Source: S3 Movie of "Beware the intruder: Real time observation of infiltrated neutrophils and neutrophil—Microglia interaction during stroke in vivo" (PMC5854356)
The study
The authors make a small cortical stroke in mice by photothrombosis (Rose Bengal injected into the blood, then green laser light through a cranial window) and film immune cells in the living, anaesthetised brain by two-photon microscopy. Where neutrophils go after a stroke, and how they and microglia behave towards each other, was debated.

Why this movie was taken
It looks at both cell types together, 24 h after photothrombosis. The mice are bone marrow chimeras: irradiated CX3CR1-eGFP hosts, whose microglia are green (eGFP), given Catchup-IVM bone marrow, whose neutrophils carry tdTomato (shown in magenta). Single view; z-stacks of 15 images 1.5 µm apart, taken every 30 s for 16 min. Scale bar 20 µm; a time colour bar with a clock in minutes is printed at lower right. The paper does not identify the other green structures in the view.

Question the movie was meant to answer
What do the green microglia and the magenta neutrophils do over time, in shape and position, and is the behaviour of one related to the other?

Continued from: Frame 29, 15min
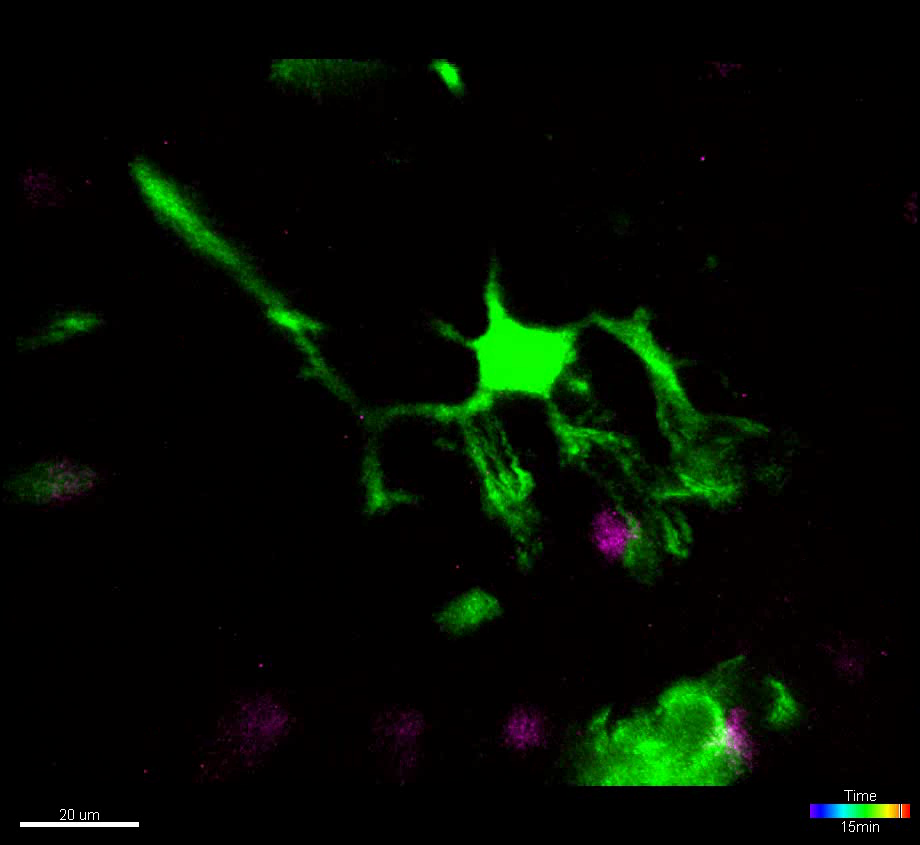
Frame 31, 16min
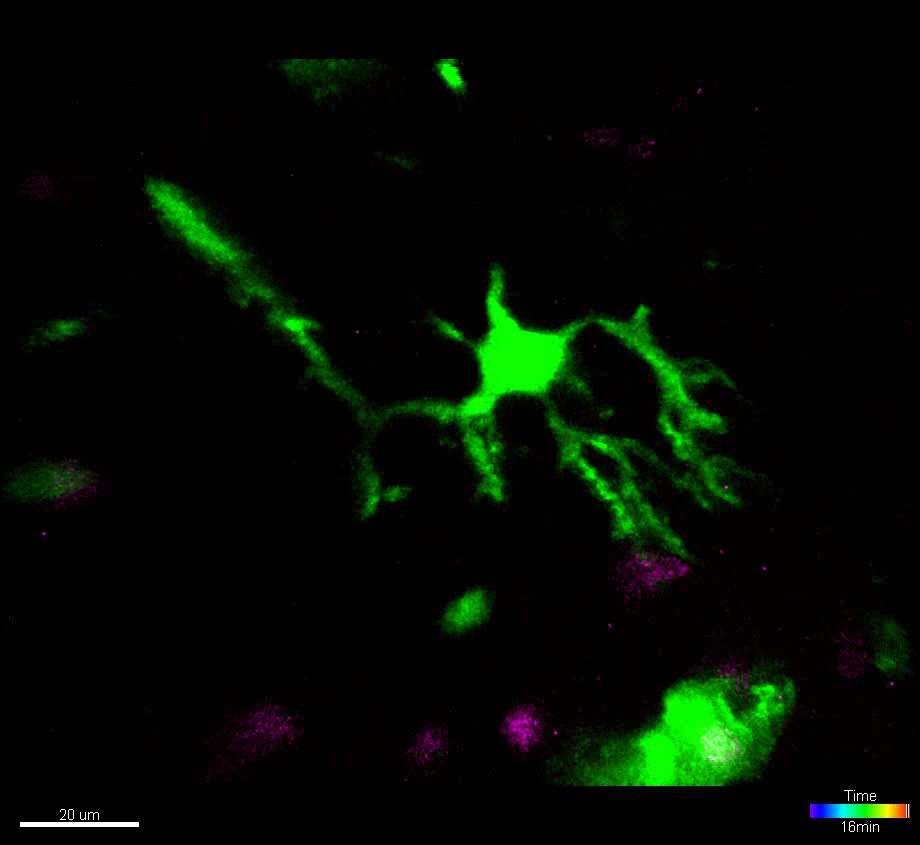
The neutrophil slips free of the microglia's most cup-like embrace yet. Within about 30 s a microglial strand crosses it and a lamella curves around its far side, so its tdTomato appears as two lobes; it may be squeezing past the strand. By the end the cup has become slender branches and the neutrophil, spread and dimmer, lies just beyond their tips, about 9 µm from its resting place. Its pause was therefore brief, and any adhesion did not hold it.

The microglia also folds its ruffles away elsewhere. The thick process's fan resolves into twigs, the ring opens, and the process beneath the soma withdraws about 10 µm with no neutrophil there. Remodelling thus continues both with and without neutrophil contact.

The lower eGFP structure, probably a second microglia, brightens sharply and spreads past its neutrophil, whose rounded tdTomato now lies within its outline. In the companion film's slightly different viewing angle, however, the same neutrophil sits on that cell's flank at the same moment. The overlap therefore fits two cells lying one over the other, in close contact or nearly so, better than uptake, although a partial cup remains possible. A second, fainter patch of tdTomato, probably another neutrophil, appears at the edge of its upper fold in the last minute.

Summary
One day after the stroke, a resident microglia with an enlarged-looking soma shares the cortex with marrow-derived neutrophils. Its soma shifts by only 2–3 µm while its processes remodel, probably by actin assembly and contraction. One neutrophil crawls repeatedly around it. It reaches a branch by about 2 min, moves toward the thick process by 4 min, and enters the pocket between soma, branch and thick process by 6–8 min. The microglia arches over the pocket, the neutrophil's signal is lost at about 9.5 min, and the microglia builds a looped lamella there. A trace of signal returns within 30 s, and a neutrophil, probably the same one, squeezes past the branch and is out by 13 min, so the pocket did not hold it. The microglia's lamellae then fan out on that side (13–14 min). The neutrophil elongates, pauses and rounds over a minute to 15 min, is partly embraced, and lies just beyond the branch tips at 16 min. By then the lamellae have become slender branches. Other neutrophils range from mobile to nearly stationary; several that seem to arrive at 4 min only reflect stronger tdTomato detection. Near the end, a second eGFP cell, probably another microglia, spreads across another neutrophil.

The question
The movie answers this partly. It clearly shows that the microglia remodels around a nearly fixed soma, while one neutrophil alternately crawls, elongates and rounds (0, 4, 14 and 16 min). A relationship is suggested by curved twigs beside the arriving neutrophil (6 min), arching over it (8 min), and lamellae advancing alongside it (13–15 min). However, similar loops and extensions form where no neutrophil is visible, here and on other microglia in a wider companion film of the same field, and the neutrophil often makes the approach itself. The largest single advance, about 15 µm at 13–14 min, has no neutrophil at its tip. Contact-triggered or attracted growth is therefore plausible but unproven. In the inflamed, LPS-treated brain, microglial processes have been seen stretching toward points of neutrophil contact (PMC7753044), and after arterial stroke reactive microglia engulf neutrophils at the lesion's edge (PMC6513908). No completed engulfment by the central microglia is visible here. The final overlap with the lower microglia looks like uptake from one angle, but the companion film's slightly different angle puts the neutrophil on the cell's flank.

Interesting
1. The microglia converts blunt processes into broad lamellae and then into slender branches within minutes (8, 14 and 16 min). This could be a switch between ruffling and sampling. I am confident of the shape change, less so of its cause: its soma profile shrinks by about a quarter from 1 to 16 min and a nearby eGFP body dims, so slow drift in depth may contribute. Actin reporters and Rac or Arp2/3 inhibition, with a fixed-depth reference, would test it.

2. The neutrophil probably returns to the same microglia instead of passing by. Local cues, adhesion or confined tissue paths could retain it. I am fairly sure, because the signal is lost only briefly, returns in the same pocket, and is joined as one track in the companion film; that joining is still an inference. Sparse photoconversion and three-dimensional tracking, compared with randomised paths, would test this; integrin blockade would test adhesion.

3. One neutrophil left of the lower microglia moves only about 2 µm net in 15 min, while others crawl. It could be vessel-bound, dying or arrested in tissue. I am fairly sure of the difference in motility, but not of the reason. A vessel dye and viability reporter would separate these, and longer imaging would show whether microglia take up stationary neutrophils preferentially.

